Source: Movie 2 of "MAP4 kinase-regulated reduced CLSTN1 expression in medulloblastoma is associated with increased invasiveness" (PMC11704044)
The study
The authors examine the expression, location and function of calsyntenin-1 (CLSTN1), a neuronal protein linked to vesicle transport and cell-cell contact, in cultured cells of this childhood brain tumour, and test its relation to MAP4 kinases.

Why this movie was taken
It is part of the live description of CLSTN1 in tumour cells. Human UW228 medulloblastoma cells stably overexpress CLSTN1 tagged with mNeonGreen; the single channel, shown in grey, reports the tagged protein (brighter means more). Confocal imaging, 63x objective, 488 nm laser, one frame every 30 s; the printed clock runs from 0 to 630 s. Scale bar 5 µm. One panel, an enlarged region; if this is Movie 2, the paper describes it as a lamellipodia-like structure at the cell's leading edge. Whether the cells received solvent (DMSO) or the MAP4 kinase inhibitor is not stated for this movie.

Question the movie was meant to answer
Where is tagged CLSTN1 in this part of the cell, and how does its distribution change over about ten minutes?

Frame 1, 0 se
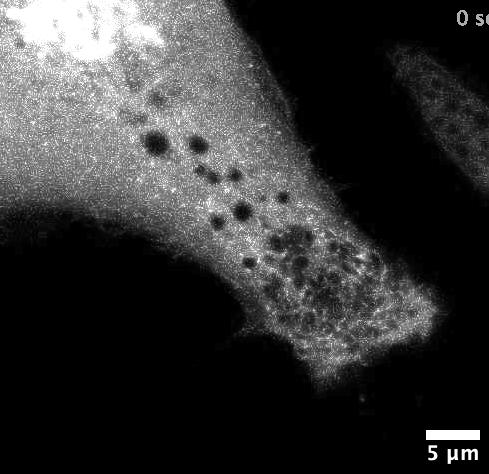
This UW228 medulloblastoma cell has extended a broad process that ends in a flattened, blunt tip, and tagged CLSTN1 fills it from the cell body to the margin. CLSTN1 is a single-pass membrane protein; in neurons it links vesicles to kinesin-1, which carries them outward along microtubules from the Golgi (PMC6896704). The movie asks whether the tumour cell delivers CLSTN1 to its edge, and whether the protein redistributes there over ten minutes.

At the start, the pool is strongly graded. The saturated mass in the cell body is probably Golgi, loaded by overexpression: an overlapping view from the same recording shows it as a compact, perforated structure tucked beside what is probably the nucleus. Along the shaft the signal is nearly even, with fine specks that could be small carriers. The same view shows the haze filling the presumed nucleus too, so part of it is probably soluble tag, as expected if cleavage frees a tagged tail (calsyntenins are cut by γ-secretase, PMC3637299), on top of ER and plasma membrane. Round compartments about 1–2.5 µm across exclude the protein from their interiors, so they are probably vacuoles, large endosomes or lipid droplets. At the tip, CLSTN1 forms a mesh around many smaller unlabelled spaces, with brighter patches near the margin and at the two corners, consistent with packed vesicles or an ER network. Thin spikes on the flanks could be filopodia or retraction fibres, so one frame cannot show whether this edge is advancing. A neighbouring cell carries much less CLSTN1.

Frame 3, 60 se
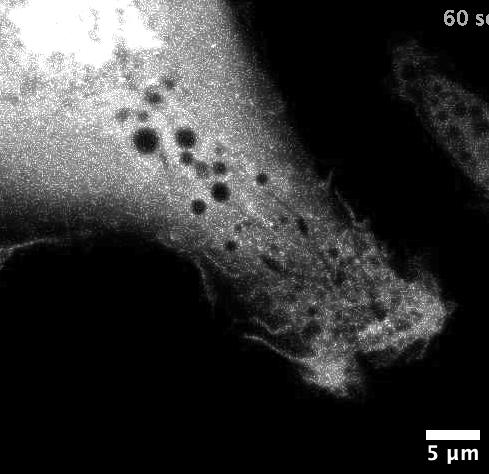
The cell draws the round compartments of its process inward, toward the cell body. Those nearest the tip travel about 2–3 µm in the minute, the large one nearest the body only about 1 µm, so they crowd together in nearly fixed order. Graded movement of neighbours could come from actomyosin-driven cytoplasmic flow, or from dynein carrying each compartment at its own speed. The process does not visibly shorten, so contraction of the shaft is not shown.

The tip does not follow. Its two corners push out by about 1 µm, and the margin between them becomes notched. CLSTN1 concentrates in these lobes, consistent with local accumulation or simply thicker, folded membrane.

CLSTN1 also marks thin, curved fibres along both flanks, clearest by 60 s. They could be retraction fibres or filopodia. The tip's mesh of unlabelled spaces persists at 30 s, then largely disappears. The cell body brightens and its juxtanuclear mass blurs in the same interval, so the focal plane probably shifted; the loss of the mesh and the sudden clarity of the fibres therefore prove neither vesicle fusion nor CLSTN1 transport.

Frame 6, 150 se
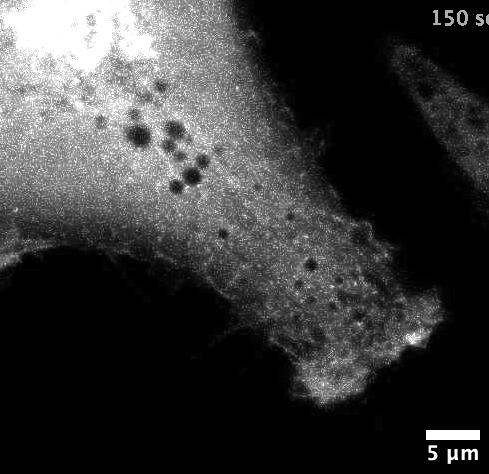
The process keeps drawing its inner contents toward the cell body while its end remodels. The compartments midway along the shaft travel a further 3 µm or so at about 1 µm per 30 s, but the largest, nearer the body, moves under 1 µm, so they bunch up. A compartment in the tip also drifts inward, consistent with continuing rearward flow, though motor transport remains possible.

At the edge, one lobe widens and advances about 1 µm while the notch beside it fills in; the other corner barely moves. This looks like local ruffling or protrusion, probably actin-driven. CLSTN1 ends up concentrated in a small marginal patch, either clustered vesicles or folded membrane.

A roughly 2.5 µm unlabelled compartment sharpens behind the edge by 120 s and is gone by 150 s. It could be a macropinosome, or a space crossing the focal plane.

Small unlabelled spaces return in the tip, favouring focus over fusion for their earlier loss. The flank fibres reshape within 30 s, so ruffles or filopodia now seem likelier than retraction fibres.

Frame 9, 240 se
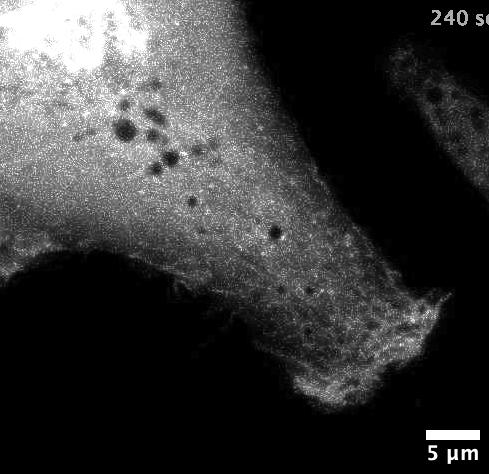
The leading edge ruffles without gaining ground. The corner that held the concentrated CLSTN1 patch bursts by 180 s into a fan of fine spikes and a faint sheet, which draws back by 210 s; by 240 s CLSTN1 lies in folds parallel to the margin, with one sharp spike left at the corner. So the patch was probably folded membrane, reshaped by actin, more than a stable vesicle store. The flank facing the neighbouring cell loses much of its fringe and straightens.

Inward movement continues, but unevenly. The compartment from behind the tip travels about 5 µm toward the body by 210 s and then stalls, while another in mid-shaft moves little at first and faster afterwards. That points to motor-driven transport, probably dynein, on top of any bulk flow.

Near the body, one compartment becomes oval, either two touching or fusing, or one deforming. Several neighbours fade, probably leaving focus. The shaft's CLSTN1 haze is smooth and falls roughly by half from the body to the tip, which may simply follow the process getting thinner.

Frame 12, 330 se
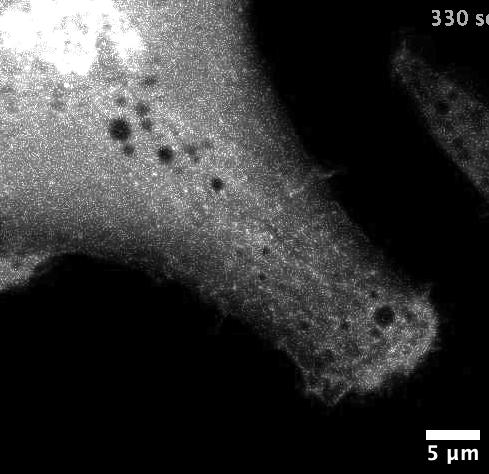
The tip may be taking up fluid by macropinocytosis as its ruffles collapse. Behind the folds present at 240 s, an irregular unlabelled gap opens by 270 s, an oval space lies about 1.5 µm closer to the margin at 300 s, and a sharp, round compartment about 2 µm across is there at 330 s, now moving inward. That order would fit a ruffle closing over and its cup rounding up, but no closure is visible and there is no fluid tracer, so a vacuole moving into focus is just as possible. Meanwhile the corner spike shortens, the margin smooths and CLSTN1's parallel folds disperse, while the other lobe thins to a pleated edge.

Inward traffic is clearly individual. The compartment that stalled at 210 s barely moves until 300 s, then apparently covers about 6 µm in 30 s, while two small neighbours move roughly 1.5 and 3 µm. Closer to the body, one compartment travels 3 µm past a nearly stationary neighbour. Bulk flow alone cannot produce this; dynein on microtubules probably does. CLSTN1 shows no net build-up at the edge.

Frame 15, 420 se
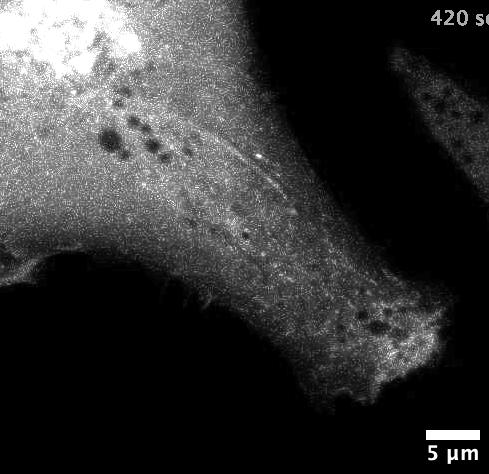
CLSTN1 briefly lines up along the shaft. By 420 s a thin, gently curved filament roughly 11 µm long runs along the process axis, absent 30 s earlier, with a very bright punctum beside it. This could be an elongated membrane tubule, or carriers strung along a microtubule, as expected of a kinesin-1-linked protein. A fold of upper membrane entering focus fits too, and one frame shows neither direction nor delivery.

Inward traffic continues in stop-and-go fashion. The outermost large compartment of the shaft cluster pauses until 360 s, then travels about 5 µm in a minute, closing from 5.5 to 1.5 µm behind a neighbour that moves only about 1 µm. The group gathers beside the saturated mass, as dynein cargo would.

The presumed macropinosome fades by 390 s among smaller spaces; an oval remnant or another compartment lies there at 420 s. It may have shrunk, divided or left focus. CLSTN1 stays concentrated in one ruffled lobe beside a dimmer, probably thinner one, without clear edge advance.

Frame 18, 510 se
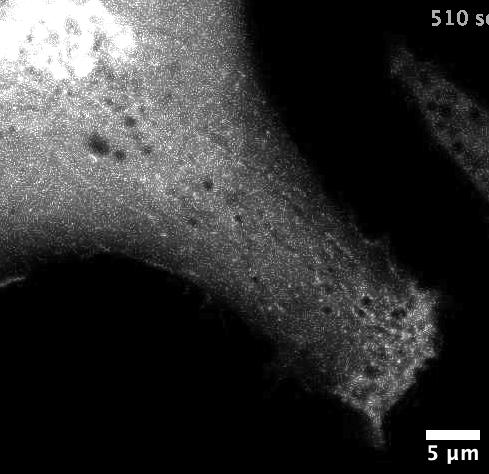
CLSTN1-bearing membrane now probably travels outward. The thin filament shifts about 7 µm toward the tip by 450 s, and a bright punctum beside it lies 7 µm farther out as well, about 0.25 µm/s if both are the same structures. The filament forks at its distal end, then shortens and nearly fades by 510 s. Outward displacement, branching and the accompanying punctum favour a membrane tubule pulled along microtubules, as kinesin-1 could do; in another recording of this study, similar CLSTN1 filaments run from the juxtanuclear pool into the process. A moving fold crossing the focal plane remains possible, and no delivery to the margin is visible.

Inward traffic differs by place. The cluster near the saturated mass barely moves until 480 s, before several members fade, yet farther out two small compartments travel about 2.5–3 µm toward the body from 450 to 510 s. Another apparently moves 3–4 µm back toward the tip, so transport may be bidirectional.

The tip narrows to a wedge. Its dim lobe thins and draws in while the CLSTN1-rich mesh spreads into that corner, sprouting short spikes by 480 s and a tapered one about 3 µm long by 510 s, probably actin-driven. Two compartments seen side by side at 450 s form one irregular space at 480 s, through fusion or overlap.

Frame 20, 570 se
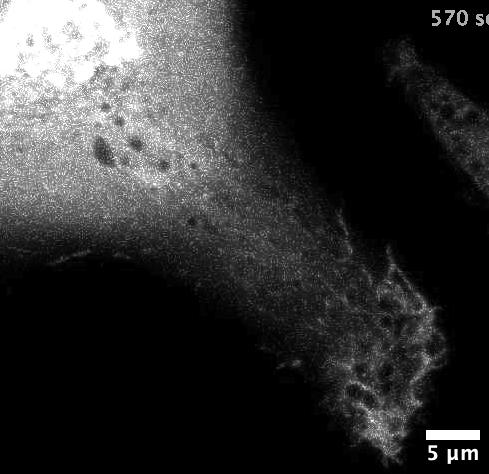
The tip now protrudes at the corner that held the spike, the clearest gain of ground so far. By 540 s the spike lengthens by about 2 µm with a faint sheet beside it; by 570 s a CLSTN1-rich lobe fills that space, putting the broad margin 4–5 µm farther out. Spike first, then sheet, suggests Arp2/3-driven membrane spreading around a filopodium-like actin bundle, with CLSTN1 carried in the membrane.

Behind it, CLSTN1's fine mesh gives way to bright folds and rims around unlabelled hollows, one 2–3 µm long. These could be ruffle cups or forming macropinosomes, though no closure is visible. A fold about 8 µm long along the flank at 540 s breaks into shorter pieces and a loop, so it is probably a ruffle.

At 540 s the outer shaft suddenly dims and loses its specks while the cell body brightens and its juxtanuclear mass blurs, so a focus shift, probably upward, explains this and part of the new fold pattern. The lobe's filling comes after that shift, so it is more likely real spreading. Near the body, the largest compartment touches a smaller one, then becomes elongated, through fusion or overlap.

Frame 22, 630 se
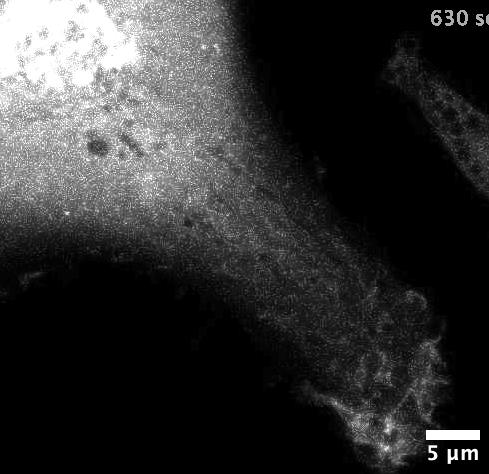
The tip advances as a sheet, then folds again. By 600 s membrane fills the notch in the broad margin, about 2 µm deep, and CLSTN1 lines a straight edge. By 630 s that edge has split into two ruffled, spiky CLSTN1-rich patches, while the corner facing the neighbour thins to a faint arc and its spike is gone. The outer lobe now reaches the limit of the imaged field, so its full advance is unknown. Actin-driven spreading followed by local collapse fits, though focus may contribute to the dimming. The rimmed hollow seen at 570 s loses its outline within 30 s, so it probably did not seal as a macropinosome.

Near the body, two compartments close from about 3.5 to 1.5 µm, then form one rod, through docking or early fusion. The large elongated one rounds up, as a fused vesicle relaxing would, though separation or a focus change is possible.

Over ten minutes, CLSTN1 stays densest in the body and repeatedly rearranges with the tip's membrane folds; sustained delivery to the edge is not demonstrated.

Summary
CLSTN1 is a membrane protein that this tumour cell probably makes and stores at a juxtanuclear Golgi; it spreads through a broad process to a motile tip. From 0 to 630 s the signal is densest in the cell body. The shaft carries fine specks and a haze, nearly even at 0 s and later fading toward the tip; part of it is probably soluble tag, because it also fills the presumed nucleus. From 0 s onward, rounded unlabelled compartments move toward the body. Early on they drift together (0–150 s), but later they pause, run and pass one another (180–420 s), which suggests dynein-driven transport, perhaps with some bulk flow. Some still travel inward along the shaft at 450–510 s, and some approach or merge near the body by 510–630 s. A CLSTN1-bearing filament appears at 420 s, shifts tipward with a bright punctum and forks by 450 s, then nearly fades by 510 s; it may be a pulled membrane tubule.

The tip mostly ruffles in place until about 480 s. A spike then grows (510–540 s), membrane fills in around it (570–600 s), and the edge breaks into ruffles by 630 s. Actin probably drives this, carrying CLSTN1 in the membrane.

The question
Partly answered. Tagged CLSTN1 lies in the saturated body pool, the shaft, and the tip's mesh, folds, spikes and margin. At the edge it rearranges within 30–60 s: from a mesh at 0 s to a marginal patch at 150 s, a broad lobe beside a thinner one at 330 s, a mesh with a spike at 510 s, and ruffled patches at 630 s. It follows the protruding membrane and shows no lasting build-up. Several things stay open: whether vesicles deliver it there, whether it is enriched beyond membrane thickness, and whether it drives protrusion. There is no membrane, actin or organelle marker, the whole cell changes focus abruptly at 30–60 s and 510–540 s, overexpression may alter location, and treatment is unstated.

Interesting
1. Unlabelled compartments travel inward in stop-and-go runs and may fuse near the body. They could be macropinosomes or late endosomes on microtubules, or lipid droplets. I am fairly sure of the movement, but not of identity or fusion. Test with fluorescent dextran, LAMP1 and a lipid-droplet dye, nocodazole or dynein inhibition, and fast z-stacks.

2. The clearest advance begins with a spike that a sheet then engulfs (510–570 s). A filopodium-like bundle may guide Arp2/3-driven spreading. The spike appears before the focus shift and the filling follows it, but the order was seen once and the mechanism is a guess. Test with an actin reporter plus CK-666 or a formin inhibitor, using a membrane dye to correct CLSTN1 for folding.

3. The neighbouring cell has much less CLSTN1, yet its end also looks spread and fringed by 630 s. High CLSTN1 may not be needed for ruffling. My confidence is low, with one cell and endogenous protein unseen. Test by comparing edge dynamics across expression levels and after CLSTN1 knockout and rescue.

